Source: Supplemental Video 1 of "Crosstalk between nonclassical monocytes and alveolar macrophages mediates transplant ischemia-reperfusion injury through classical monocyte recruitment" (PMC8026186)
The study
The authors transplant left lungs between mice and test what immune cells already in the donor lung, among them nonclassical monocytes in its blood vessels, have to do with the arrival of the recipient's classical monocytes after reperfusion.

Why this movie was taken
It belongs to a pair (Videos 1 and 2) comparing wild-type donor lungs with Nr4a1-/- donor lungs, which lack nonclassical monocytes. The caption does not give the genotype; this is probably the wild-type donor, judging by figure order. It is intravital two-photon imaging of the graft in a living, anaesthetised, ventilated mouse, about 2 to 2.5 h after reperfusion; these transplants were syngeneic (B6). Green: CCR2-GFP cells, used to follow classical monocytes. Red: blood vessels, filled with injected Qdot 655. Single panel, shown as a boxed volume. The printed clock runs from 0 to 27 min 42 s over 82 frames, about 20.5 s apart. Scale bar 20 µm.

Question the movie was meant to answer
How many CCR2-GFP cells are in the graft, where are they relative to the vessels, and how do their number and position change during this period?

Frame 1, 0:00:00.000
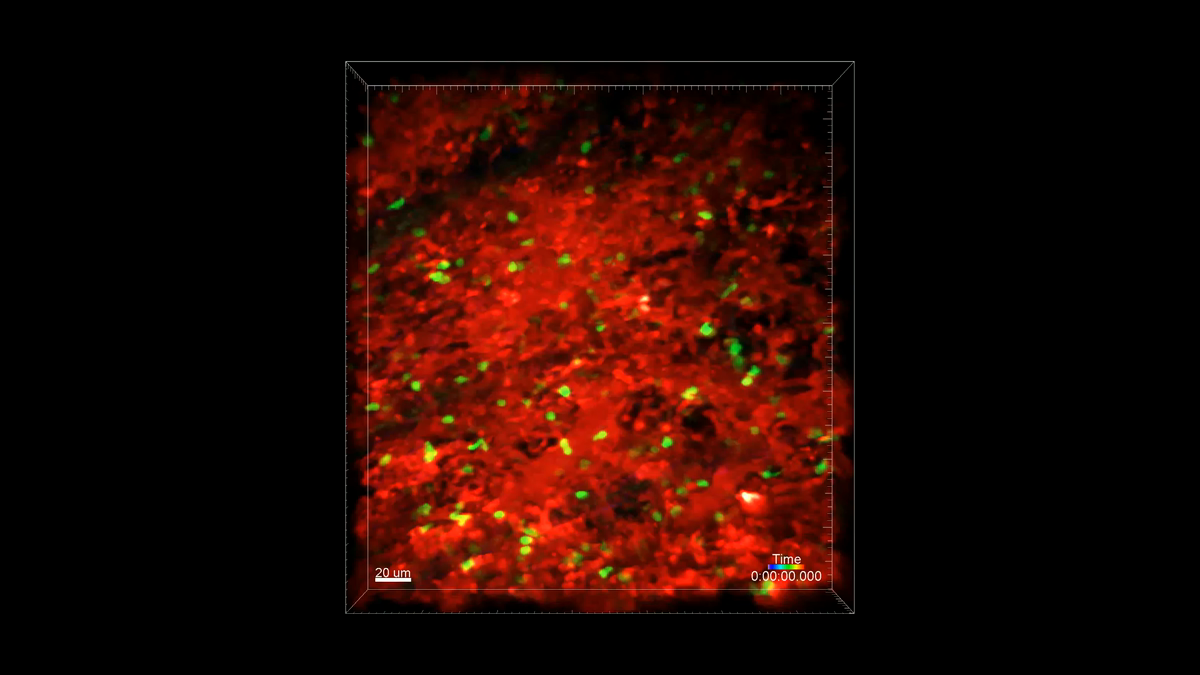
The perfused capillary bed of this transplanted lung already holds many CCR2-GFP cells, so classical monocytes have accumulated before the start of the movie, about two hours after reperfusion. In the lung, capillaries form a dense mesh around the alveoli, so blood runs a thin wall away from air. Qdot 655 in the plasma shows this mesh as a tightly packed, mottled network, with broader, evenly filled bands that are probably larger vessels. The dark gaps that exclude the dye are probably airspaces, though poorly filled or deeper tissue would look similar.

Classical monocytes enter the blood from bone marrow, using CCR2, and from a reserve in the spleen. In mouse lung transplants, donor nonclassical monocytes help recruit neutrophils, while spleen-derived recipient CCR2+ monocytes help those neutrophils leave the vessels [PMC10940088]. The paired movies test what happens without the nonclassical cells.

Here about 70 bright CCR2-GFP cells, and 90 to 100 counting dimmer ones, are scattered mostly singly, with a few pairs and short chains. Most are compact and rounded; some are elongated, perhaps squeezed in capillaries or crawling. Many overlap the dye, and a few lie beside dark gaps, but a projected volume cannot prove they are inside or outside vessels. One frame also cannot separate arrested cells from passing ones.

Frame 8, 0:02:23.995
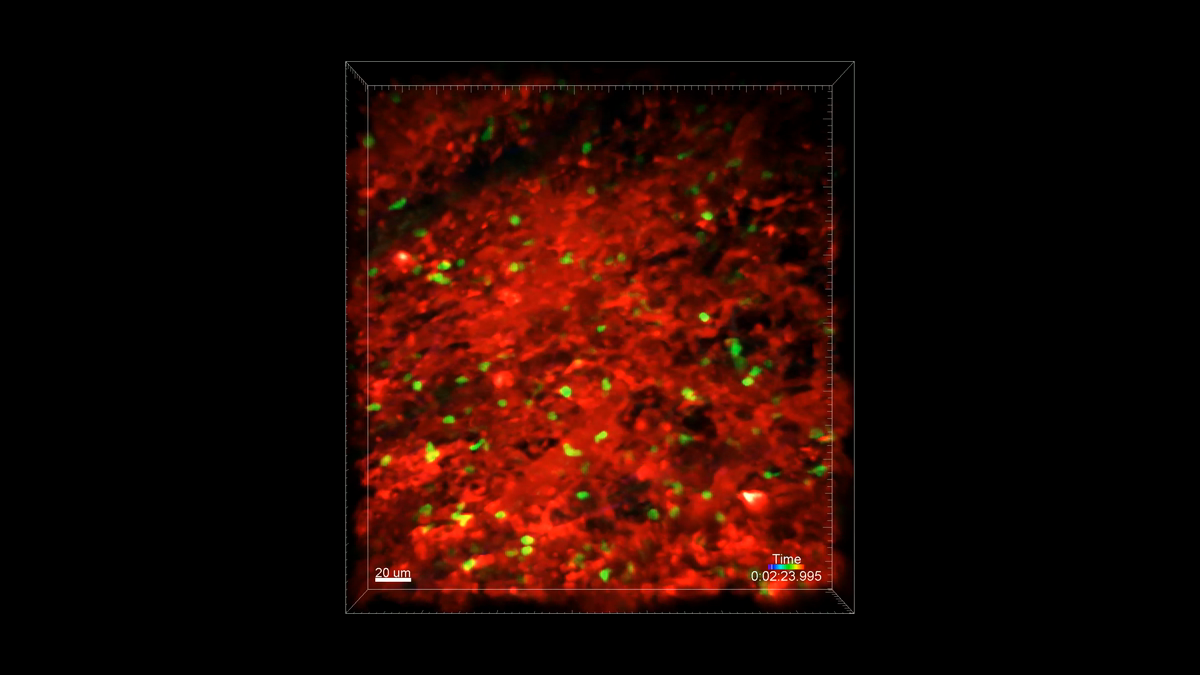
Most CCR2-GFP cells are held in place: over nearly two and a half minutes the majority keep their position and neighbours, including the pairs. Blood crosses a lung capillary in about a second, so these cells must be arrested, by adhesion to endothelium, by trapping in narrow segments, or because they have already left the vessel.

A mobile minority is also present. One bright cell beside a dye-free gap rounds up and shifts about 7 µm, and another elongates and moves roughly 10 µm, mostly within one 20 s step. Such short, stop-and-go moves with shape change suggest crawling or squeezing through capillaries. One cell appears between about 40 and 80 s and then stays, probably captured from blood. An elongated cell vanishes within 20 s, so some pass or detach. The total is roughly unchanged.

Very bright Qdot clumps also appear and lodge, perhaps dye-laden cells or aggregates carried in by continuing flow.

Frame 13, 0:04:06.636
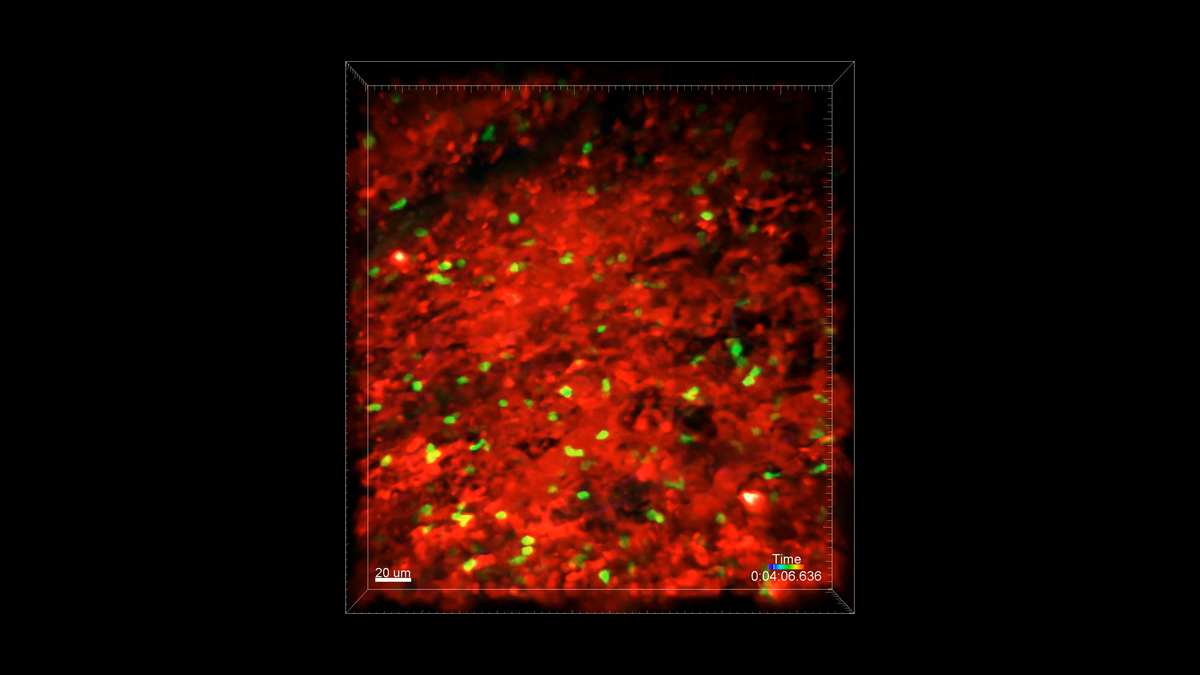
Monocyte retention in the graft continues with slow exchange: most CCR2-GFP cells, including the pairs, hold position for another 100 s, while a few leave, appear or change shape. Arrest lasting at least four minutes does not by itself show firm adhesion. In isolated mouse lungs about half of the intravascular classical monocytes stayed through 15 minutes of washout [PMC5870457], so marginated cells can be held a long time. Adhesion, trapping and a position outside the vessel all remain possible.

Long arrest is still reversible. A bright, rounded cell near a dye-free gap stays put until about 3:26. At 3:46 only a small remnant with a faint trail about 10 µm long marks the site, and by 4:06 it is gone. The cell probably detached during that step and was carried off. Elsewhere a cell appears in the dye-filled mesh at 3:05 and is still there at 4:06, a likely new capture, and a dim elongated cell in the mesh lengthens by 3:46 without leaving. Gains and losses balance, so the total has not risen.

One Qdot clump disappears between 2:45 and 3:05, so lodging is not always lasting; two very bright ones remain. A bright streak seen only at 3:05 suggests dye-laden material passing through, so flow persists locally.

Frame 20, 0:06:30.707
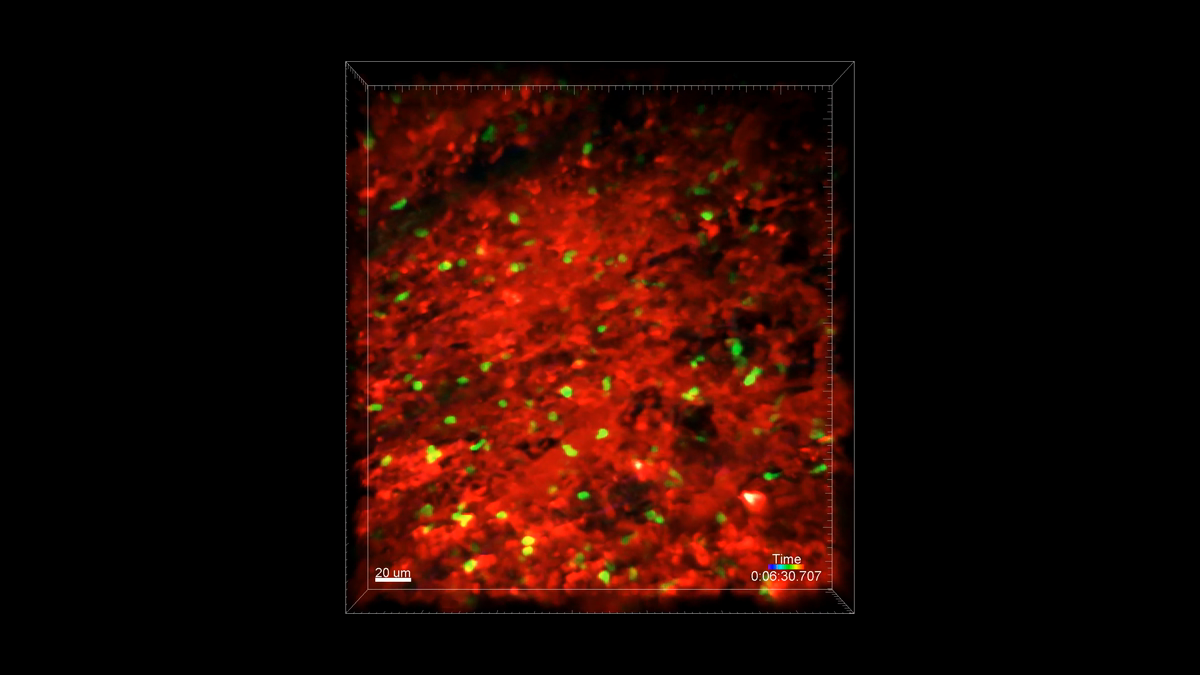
A monocyte and a bright Qdot clump now shift together, as if blood flow has changed in one small neighbourhood of an otherwise arrested population. A two-lobed CCR2-GFP body, either one stretched cell or two touching, compacts by 4:47 and is a single elongated cell by 5:08, having slid about 10 µm since 4:06. By 5:28 it lies a further 13 µm along the same line, and there it holds to 6:30. Because the cell is seen at intermediate positions, this is one cell moving and re-arresting, not a loss matched by a fresh capture. The last step, roughly 40 µm/min, is fast for crawling and fits being pushed or slipping along a capillary.

The Qdot clump nearby moves in much the same direction over the same 40 s: it slides about 7 µm by 5:08 and 8 µm more by 5:28, still very bright, and is gone by 5:49. Shared timing and direction suggest that flow through this patch rose and pushed both, although this movie does not measure flow. Another clump lodges in a different capillary region by 5:08 and persists.

Most other cells, including several pairs, keep their places, about three quarters of the original bright cells after six and a half minutes. Gains and losses balance, so the graft shows turnover rather than accumulation.

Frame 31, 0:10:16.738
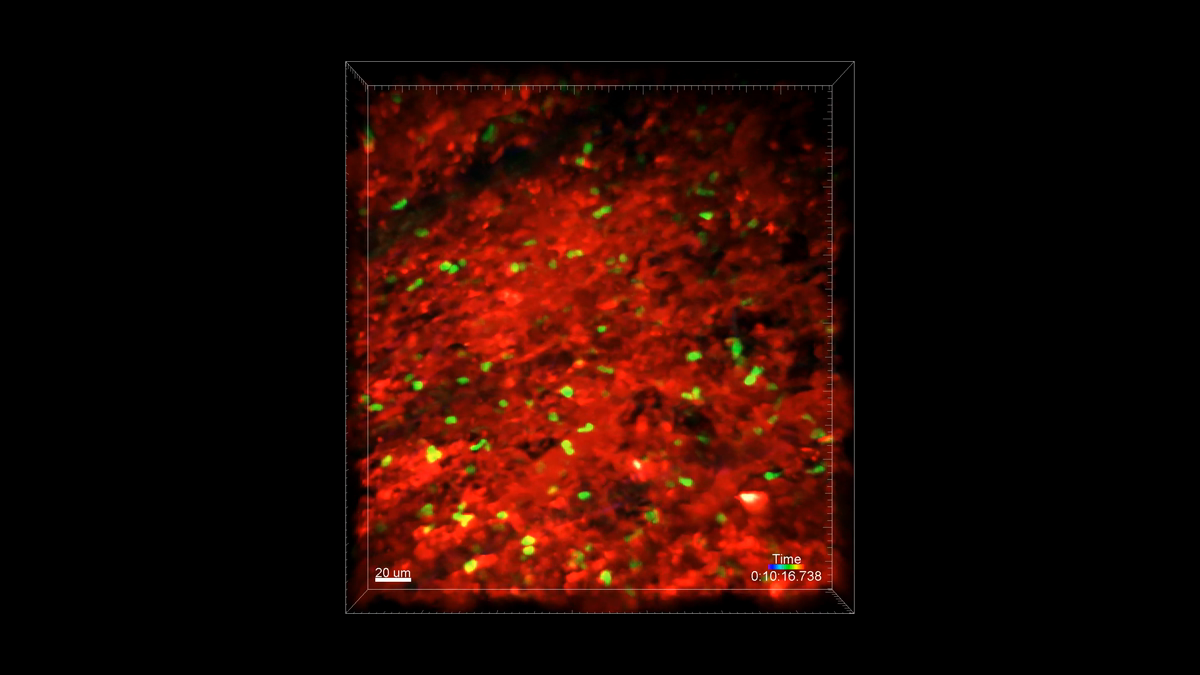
Crawling-like movement is now easier to recognise within the mostly arrested monocyte population. One CCR2-GFP cell lengthens, rounds up and lengthens again while shifting about 9 µm, mostly in the last 80 s or so. This gradual movement with shape change fits active crawling better than drift in the blood, though it does not show whether the cell is inside the vessel.

One short arrest is caught almost from its start. At 7:52 a thin CCR2-GFP streak nearly 30 µm long ends beside a long-held elongated cell, probably a monocyte carried along a vessel while it was being scanned. By 8:13 a compact cell sits at that end, holds until 9:56 and is gone by 10:16, so this capture lasted under two and a half minutes.

Between 9:35 and 10:16 another cell joins an existing pair, and one shifts about 10 µm, if it is the same cell. Nearby cells keep their positions, so tissue motion does not explain this. A bright cell present at 6:30 drifts slightly, dims and has gone by 10:16. Losses roughly offset arrivals; no clear net accumulation is visible. Both bright Qdot clumps persist, yet cells still arrive, so any blockage is local.

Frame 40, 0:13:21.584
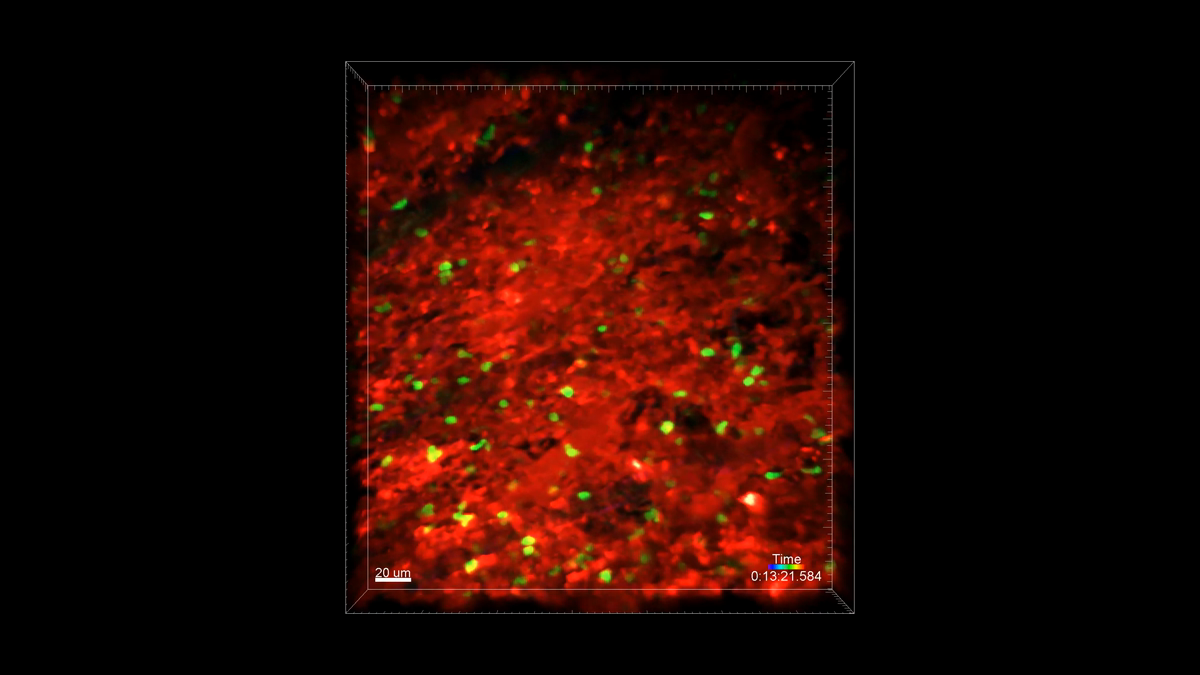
Monocyte movement and release both pick up locally, while most CCR2-GFP cells remain arrested. Above a dye-free gap, a two-lobed object, probably two touching cells, stretches into a curved form by 11:18. By 11:38 it has resolved into a small elongated cell and a large rounded cell about 15 µm away at the gap's edge. The rounded cell then shifts only a few micrometres. This short burst fits squeezing along a capillary and re-arresting, although detachment with brief drift is possible. Its GFP increasingly overlaps Qdot, so reaching the gap does not show exit from the vessel.

A neighbouring cell slides about 7 µm, suggesting crawling, and another appears across the gap by 13:00 and stays, a likely capture. Elsewhere several bright cells vanish, including an elongated one in the capillary mesh, and only a few appear. Departures now slightly outnumber arrivals, so retention is not producing net accumulation. The two bright Qdot clumps remain.

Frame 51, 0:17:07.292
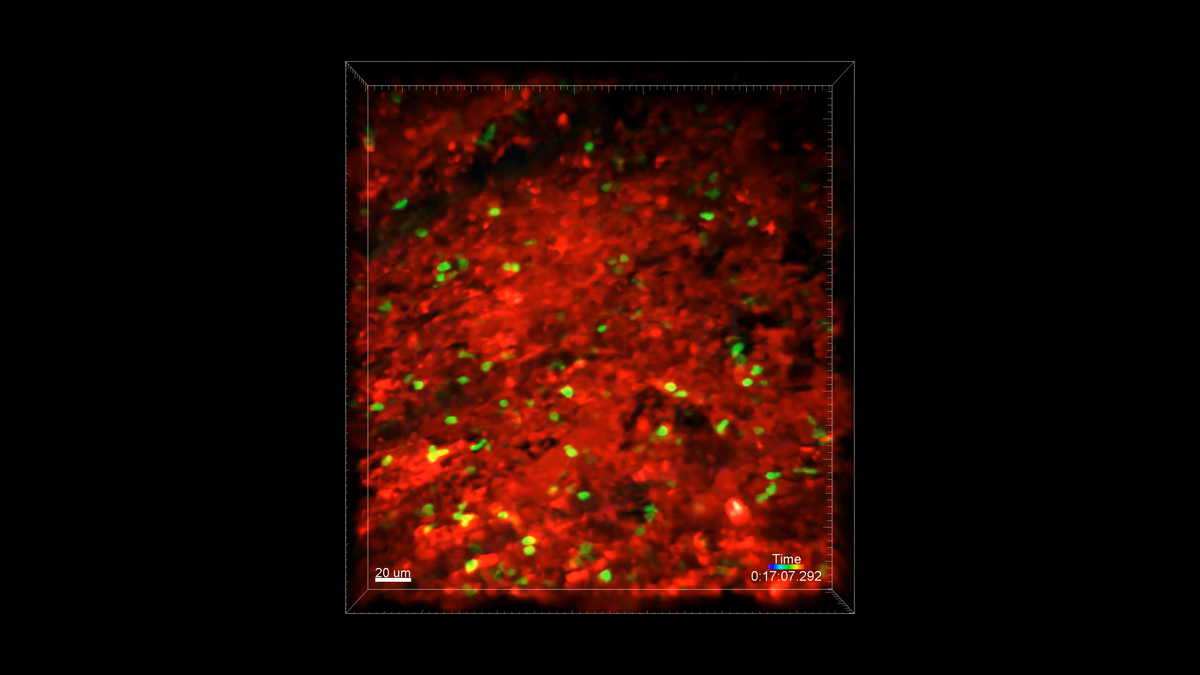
Monocytes keep redistributing within the capillary bed, and arrivals again match losses. A bright CCR2-GFP cell that stayed put until 15:04 has left its place by 15:25. At that moment a rounded cell lies about 26 µm away, touching an elongated one, and a small fragment of GFP signal lies between the old and new sites. The fragment suggests one cell in transit, which detached, drifted and re-adhered within about 20 s, too fast for steady crawling; a separate capture is less likely. By 17:07 another cell lies alone in the dye-filled mesh, probably captured, while the large cell at the edge of the dye-free gap has shifted only about 4 µm.

One Qdot clump fades by 14:02, leaving a dim remnant. The other bends, stretches at 15:04, becomes compact and, after 16:26, moves about 15 µm and broadens. That behaviour favours a dye-laden cell over a rigid aggregate, though a loosening plug is possible. A dim CCR2-GFP cell starts toward this clump first: it leaves its place by 15:04, travels about 18 µm to the clump's edge by 15:45, waits there, and moves on as an elongated, brighter cell once the clump has shifted. The clump may have blocked its path, but its clearance did not start the movement. Most other monocytes remain arrested.

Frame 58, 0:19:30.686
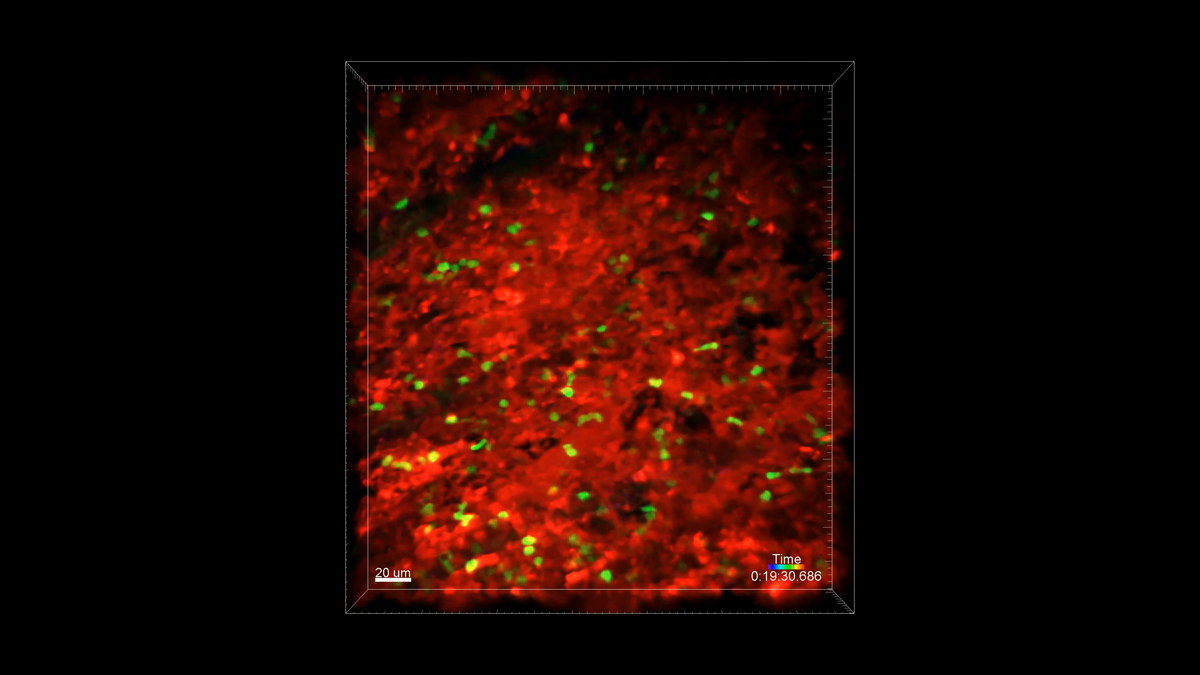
Monocyte mobility rises sharply late in this interval, as arrested cells release, stretch and regroup within the capillary bed. Until 18:49 the cells around the dye-free gaps mostly hold. By 19:10 the CCR2-GFP cell in the upper gap and a rounded one below it have gone, and an elongated cell with a thin tail lies about 15 µm from the former; it may be the same cell or a new capture. By 19:30 the large cell at the other gap's edge has drawn out into a beaded form, probably squeezing through a narrow segment, though two cells could look similar. A curved cell appears in the nearby dye-filled mesh, a likely arrival.

Elsewhere a small cluster becomes a chain of about six cells, as if lined up in one vessel. Part of that gain is local: one member of a neighbouring pair separates by 17:27, pauses, then slides about 10 µm into the chain by 19:30. Across the field arrivals outnumber losses, and bright cells rise from about 69 to 79, too briefly to call accumulation.

The large Qdot clump leaves between 17:48 and 18:08. The adjacent CCR2-GFP cell had already begun moving, so the clump's clearance did not start that movement. Local flow changes may contribute to the later burst.

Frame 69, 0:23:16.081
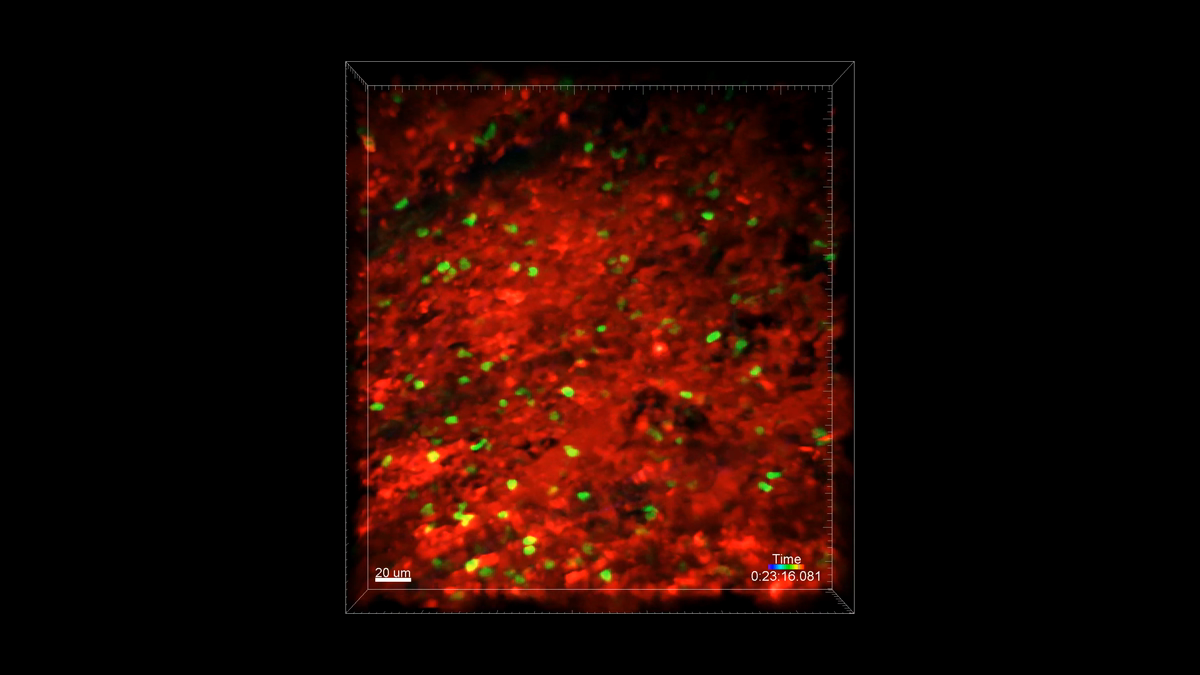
Monocyte turnover is still brisk at first, and the groups formed in the last burst prove temporary. The chain of about six CCR2-GFP cells holds to 20:52, then loosens into four or five separated cells, so that local gain was not lasting accumulation. The tailed cell beside the upper dye-free gap instead rounds up by 20:52 and stays nearby, consistent with a cell that squeezed through a narrow segment and re-arrested. By 22:55 a CCR2-GFP cell again lies in the upper gap, where an earlier one had left its place by 19:10; whether it is the same cell cannot be told.

A cell at the edge of the lower gap, held until about 21:33, stretches into an arc by 21:54 and is gone by 22:14. A forked cell is then seen only at 22:35, nearly 30 µm away, beside a Qdot clump that stretches at 22:14 and has shifted about 10 µm. The near-coincidence suggests a local change in flow, but the forked cell may be a different one, because no bright cell links the two sites at 22:14.

Other cells appear and remain, probably captured from blood, but losses slightly exceed arrivals, so the total slips back only a little.

